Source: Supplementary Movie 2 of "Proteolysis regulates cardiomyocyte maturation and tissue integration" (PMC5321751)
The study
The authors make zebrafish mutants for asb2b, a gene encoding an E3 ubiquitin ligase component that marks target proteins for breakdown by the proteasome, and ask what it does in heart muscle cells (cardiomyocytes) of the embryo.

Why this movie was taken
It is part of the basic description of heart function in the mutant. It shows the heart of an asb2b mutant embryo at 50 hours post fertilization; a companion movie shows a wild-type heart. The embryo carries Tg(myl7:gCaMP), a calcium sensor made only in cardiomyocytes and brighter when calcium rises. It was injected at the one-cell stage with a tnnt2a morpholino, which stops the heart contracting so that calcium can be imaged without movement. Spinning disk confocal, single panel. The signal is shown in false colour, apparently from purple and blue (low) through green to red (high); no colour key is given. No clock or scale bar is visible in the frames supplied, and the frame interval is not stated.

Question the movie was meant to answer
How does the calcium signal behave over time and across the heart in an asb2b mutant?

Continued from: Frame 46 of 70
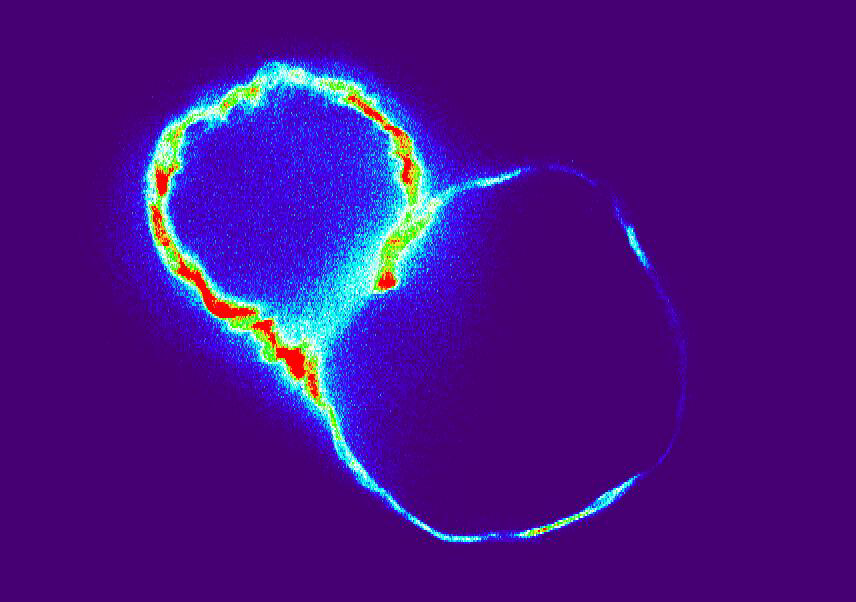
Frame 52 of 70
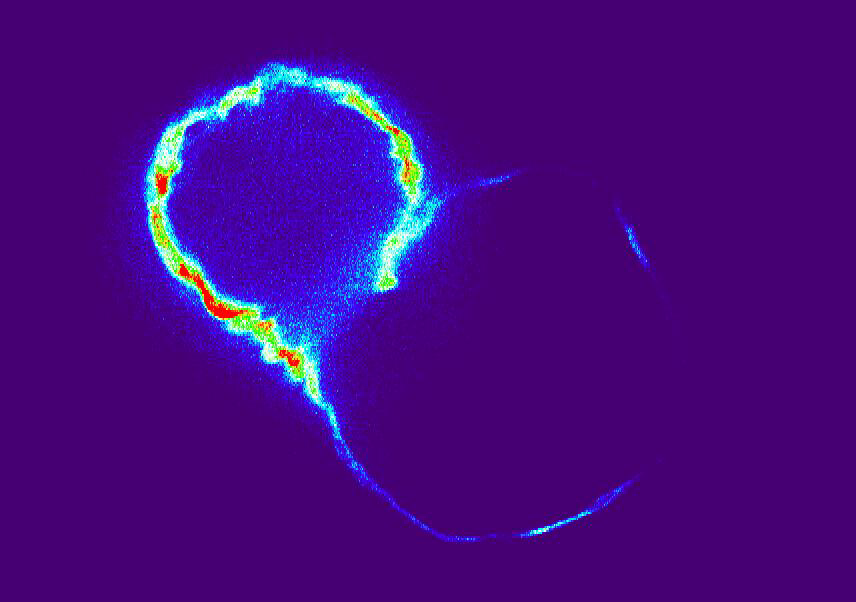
The mutant heart completes its fourth recorded ventricular calcium transient and enters shared recovery. Ventricular cardiomyocytes raise gCaMP slightly further to a peak at about frame 48, begin to dim in frame 49 and fall clearly around the whole wall from frame 50, along with the haze over the lumen.

Canal recovery now shows a direction too. In the facing wall, the atrial end loses its strongest signal first, by frames 47 to 48, while the ventricular end keeps strong patches through frame 52. The fold tip dims from frame 48 and falls clearly in frame 49, before the ventricle. Calcium clearance therefore probably follows the order of activation, although clipping at the top of the display scale could delay the apparent fall in the brightest stretches.

Most atrial cardiomyocytes fade until much of the outer wall is undetectable. The short leading patch may be slightly brighter in frame 52, when an 11-frame cycle predicts the next beat, but the change is too small to call.

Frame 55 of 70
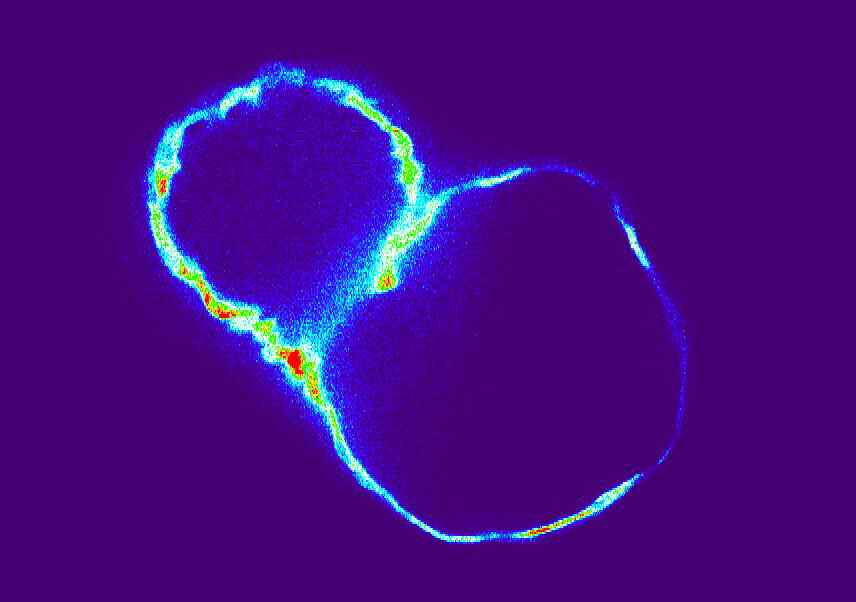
The mutant atrium fires its fifth recorded beat, and the impulse has reached the ventricular end of the canal while the ventricle is still recovering. The short outer patch on the canal-fold side brightens clearly in frame 53, so its faint rise in frame 52 was probably the start of this beat; the opposite wall barely gains until frame 54, when the whole atrium has risen. The fold base and the atrial end of the facing wall also brighten in frame 54. In frame 55 the fold tip, the ventricular end of the facing wall and the haze between them climb sharply, the same order of slow canal conduction as before.

Ventricular cardiomyocytes away from the canal keep clearing calcium throughout, so they have not yet answered. Strong canal activation in frames 10, 21, 32, 44 and 55 gives a mean cycle of about 11.25 frames. The single 12-frame interval is therefore probably a sampling effect rather than growing canal delay, and pacemaking remains regular without Asb2b.

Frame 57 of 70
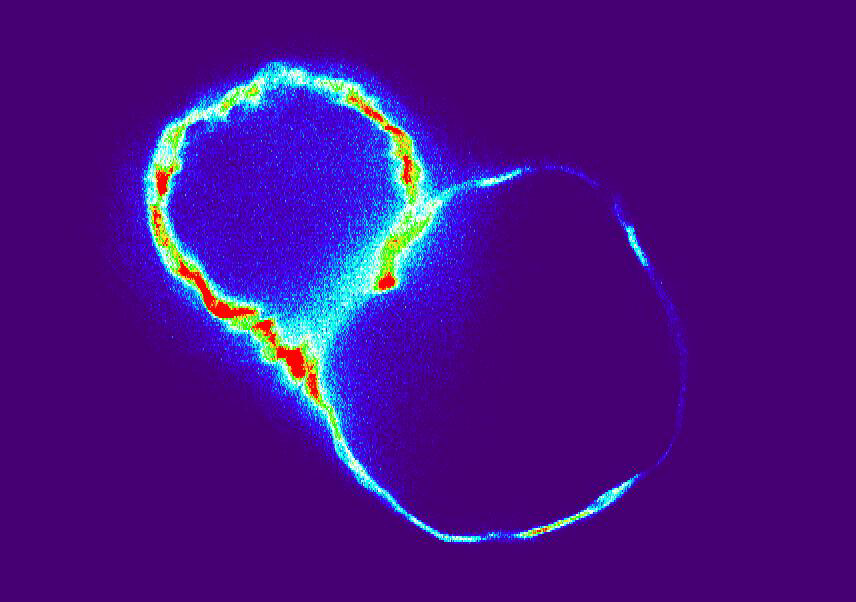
The mutant ventricle fires for the fifth recorded time, so atrial beats still conduct one-to-one without Asb2b. In frame 56, ventricular cardiomyocytes continuous with the facing canal wall raise gCaMP most and those beside the fold also rise, while the wall opposite the canal makes only about half as much of its own rise. By frame 57 that far wall is clearly brighter and the haze over the lumen has strengthened, so calcium release has probably engaged the whole chamber. This is the same near-to-far order as before, as expected if gap junctions carry excitation away from the canal.

Near and far ventricle each respond 11 frames after the fourth beat, the same interval as the canal, so canal-to-ventricle delay is unchanged at this sampling. The fold tip rises mainly by frame 56, then gains little, so its release is probably nearing its peak. Atrial cardiomyocytes are already clearing calcium: the leading patch and the outer wall dim by frame 57, returning the chambers to opposite phases.

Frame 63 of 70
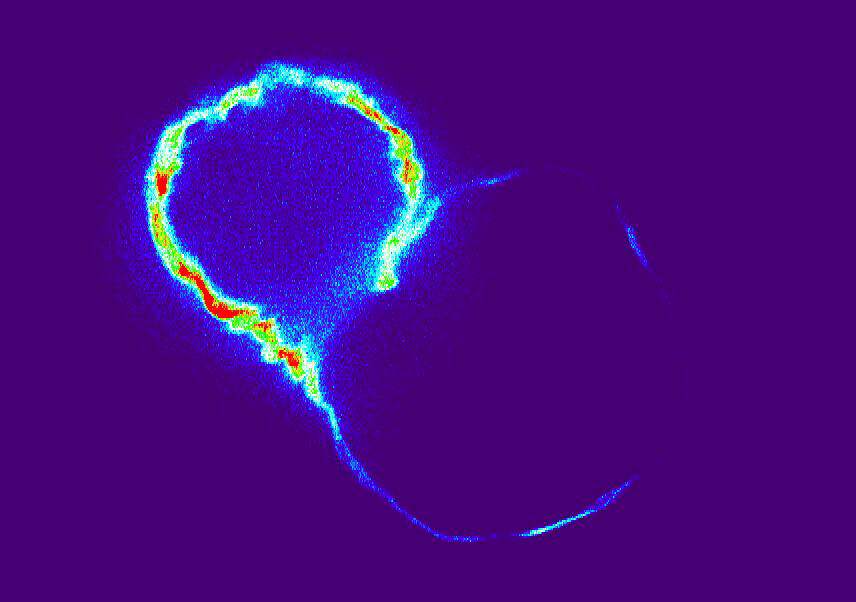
The mutant heart completes its fifth recorded ventricular calcium transient and returns to shared recovery. Ventricular cardiomyocytes raise gCaMP around the whole wall to a broad peak at about frames 59 to 60, then dim from frame 61, with the haze over the lumen following. The canal recovers first and in the same direction: the atrial end of the facing wall loses its strongest signal by frame 60 and the fold tip is falling by then, while the neighbouring ventricular wall stays strong through frame 63.

Ventricular cells take about four frames to reach peak and are still clearing at frame 63, so release and clearance fill most of the 11-frame cycle. That probably explains why each beat arrives before full clearance, though slow sensor decay would have the same effect. Most of the outer atrial wall is undetectable by frame 63, but its thinness may hide residual calcium. No new atrial beat is visible yet; the rhythm predicts one at about frame 64.

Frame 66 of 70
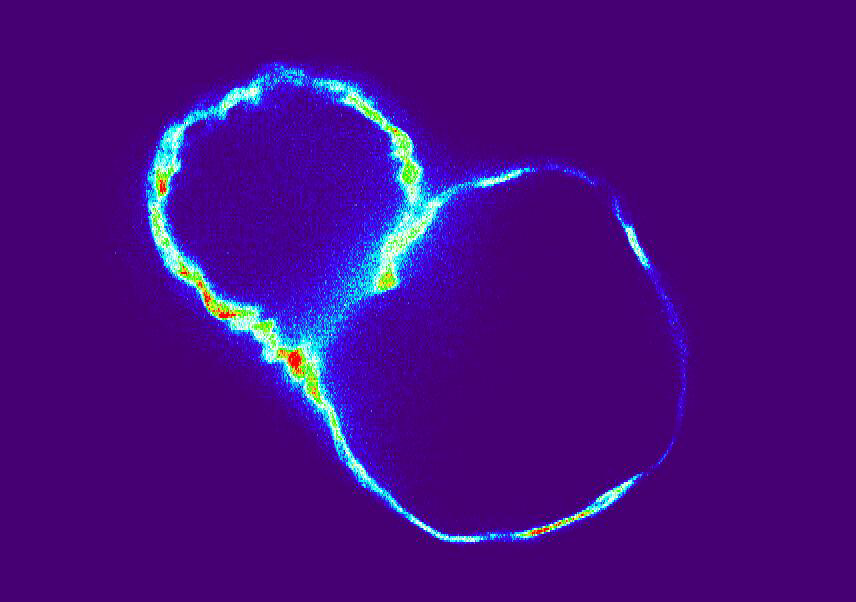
The mutant atrium fires its sixth recorded beat on schedule, and the impulse has reached the ventricular end of the canal while the ventricle is still clearing calcium. The short outer patch on the canal-fold side leads in frame 64, when the opposite atrial wall has barely changed; by frame 65 the whole atrium has risen, along with the fold base. In frame 66 the fold tip, the facing canal wall and the haze between them climb.

The impulse therefore covers most of the large atrium in about one frame, then takes about as long over the much shorter canal. That supports slower conduction there, probably from weaker gap-junction coupling and slower upstrokes in canal cells, although one-frame sampling makes this rough.

Ventricular cardiomyocytes just beyond the canal keep dimming, so they have not yet answered. Canal activation 11 frames after the fifth beat keeps the mean cycle near 11.2 frames, with no sign of drifting pacemaking or growing canal delay without Asb2b.

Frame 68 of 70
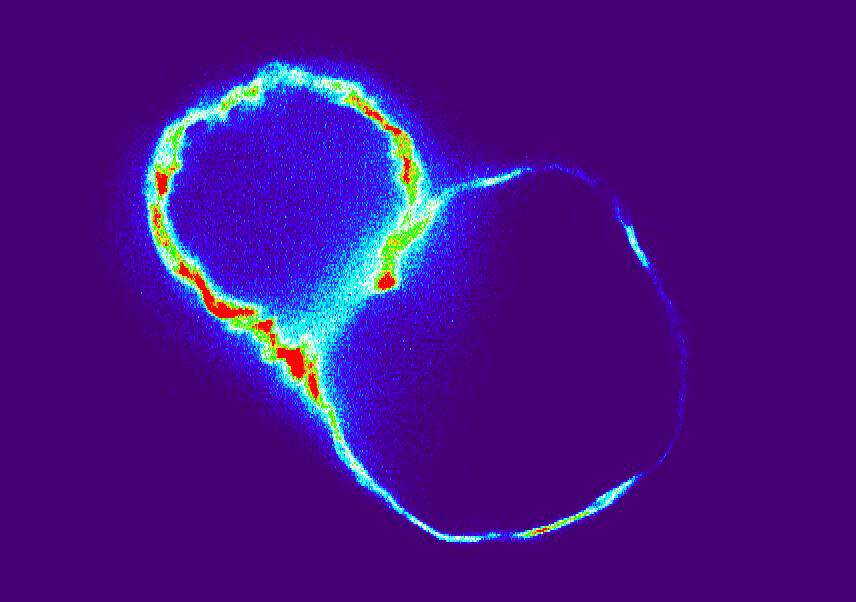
The mutant ventricle fires for the sixth recorded time, so all six recorded atrial beats have conducted to it without Asb2b. In frame 67, gCaMP rises most in ventricular cardiomyocytes continuous with the facing canal wall, and also in those beside the fold, while the wall opposite the canal makes about half as much of its own rise. By frame 68 that wall has brightened clearly and the haze over the lumen has strengthened, as expected if gap junctions have carried excitation through the chamber. Both regions respond 11 frames after the fifth beat, so canal-to-ventricle delay is still steady at this sampling.

The fold tip gains most by frame 67 and only a little after, and the atrial leading patch dims, so each region is again one step further through its own cycle.

If this mutant's heart has a contractile defect, it is therefore unlikely to come from dropped or misordered calcium transients. Abnormal amplitude, kinetics or rate remain possible, as does a fault in the contractile machinery, which the tnnt2a morpholino hides.

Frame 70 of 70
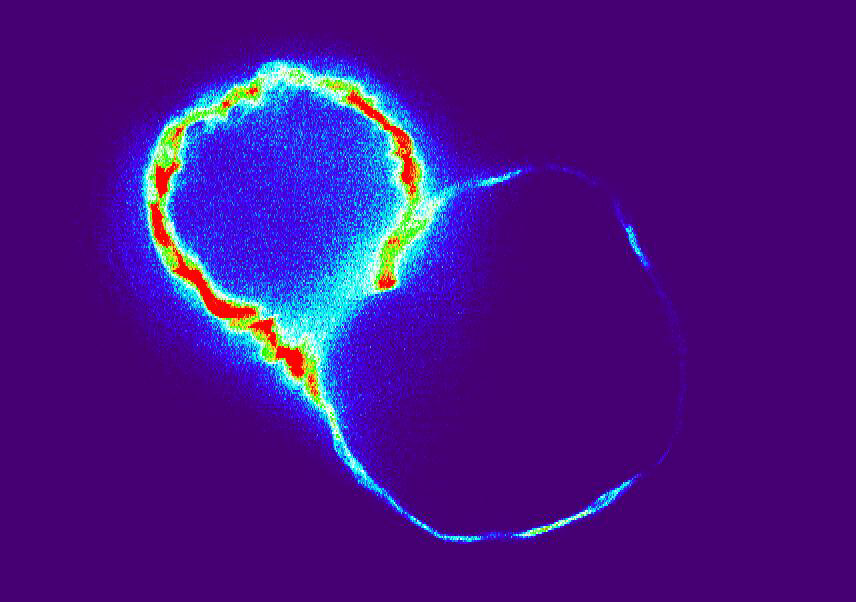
The mutant ventricle is still building its sixth calcium transient when the recording ends, while the atrium is well into recovery. Ventricular cardiomyocytes raise gCaMP around the whole wall in frames 69 and 70, including the stretch opposite the canal, which remains weakest. The lumen haze rises with them, so myocardium outside the focal plane is probably releasing calcium too. In the previous beat the peak came at about frames 59 to 60, so this one should be near its top, though its decline is not recorded.

The canal is already moving the other way: the fold tip has stopped rising and the atrial end of the facing wall loses its strongest signal by frame 70. Atrial cardiomyocytes dim throughout.

Across the movie, this asb2b mutant heart cycles calcium regularly and in order, from atrium through canal to ventricle. Without a time base or the wild-type heart, its rate, amplitude and kinetics cannot be called normal.

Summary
The mutant heart works as an electrically coupled tube in which each impulse makes cardiomyocytes raise and then clear calcium, in order from atrium through canal to ventricle. The recording opens late in one beat, with the ventricle still building its signal until frame 3, and then captures six more. Atrial gCaMP begins to rise at about frames 7, 19, 30, 41, 52 to 53 and 64, with the same short outer patch leading every time. Canal cells follow strongly at frames 10, 21, 32, 44, 55 and 66, and most of the ventricle about one to two frames later, the stretches near the canal leading by less than a frame. Ventricular signal peaks about four frames after canal activation, then falls while the atrium is dim. The cycle averages about 11.3 frames. SERCA and the sodium-calcium exchanger probably do the clearing. The walls keep their shape, as expected without troponin T, so motion does not explain the signal. Ventricular peaks and troughs stay level from beat to beat, which argues against major bleaching or run-down.

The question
In this asb2b mutant, calcium cycles regularly and travels in order from atrium to canal to ventricle, with no dropped, extra or reversed beats in six. The movie answers this clearly for one heart: frames 30 to 34, 41 to 46 and 64 to 68 show the sequence, and frames 47 to 52 the recovery. The companion wild-type heart shows the same order and is also regular, with a cycle of about 12.8 frames, so loss of Asb2b has not visibly disturbed pacemaking or atrial-to-ventricular coupling. The movie answers only partly how calcium behaves in quantity. Frame intervals are not stated, display clipping affects both hearts, and one embryo of each genotype cannot show that rate, amplitude or kinetics differ. With contraction blocked, it cannot say whether the filaments respond normally to calcium.

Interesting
Ventricular cells fire before their signal fully clears (frames 9 to 10, 32, 55, 66). The wild-type ventricle does the same, so this is probably not specific to the mutant. Slow sensor decay could cause it, and so could blocking contraction: in 3-day zebrafish larvae, tnnt2a morpholino raises diastolic calcium and slows the beat (PMC11118826). The overlap is certain; its cause is not. Faster ratiometric calcium imaging in beating and arrested hearts of both genotypes would separate these.

Canal cells recover before the ventricle (frames 25, 37, 48, 60). They activate earlier, and their transients are not shorter: at similar brightness they last about 6 frames at half height, against about 5.5 in most ventricular wall. Conduction order therefore explains the early recovery. Canal cells in 48-hour wild-type hearts have a distinct action potential with a plateau and slow diastolic depolarization (PMC2430899). I am confident of the order, less so of the small difference in duration, because the display scale is compressed. Unclipped, fast single-cell traces would test it.

The same short outer atrial patch leads in frames 7, 19, 30, 41, 53 and 64, reaching half of its rise nearly a frame before the rest of the atrium. In the wild-type heart the atrial wall on the fold side also leads. The patch could lie near the pacemaker's exit into the atrium, since Isl1-positive pacemaker cells sit at the sinoatrial junction (PMC3473062). I am fairly sure that it leads, and unsure that it lies near the pacemaker. Fast volumetric imaging with an isl1 reporter, followed by local laser ablation, would locate the source.

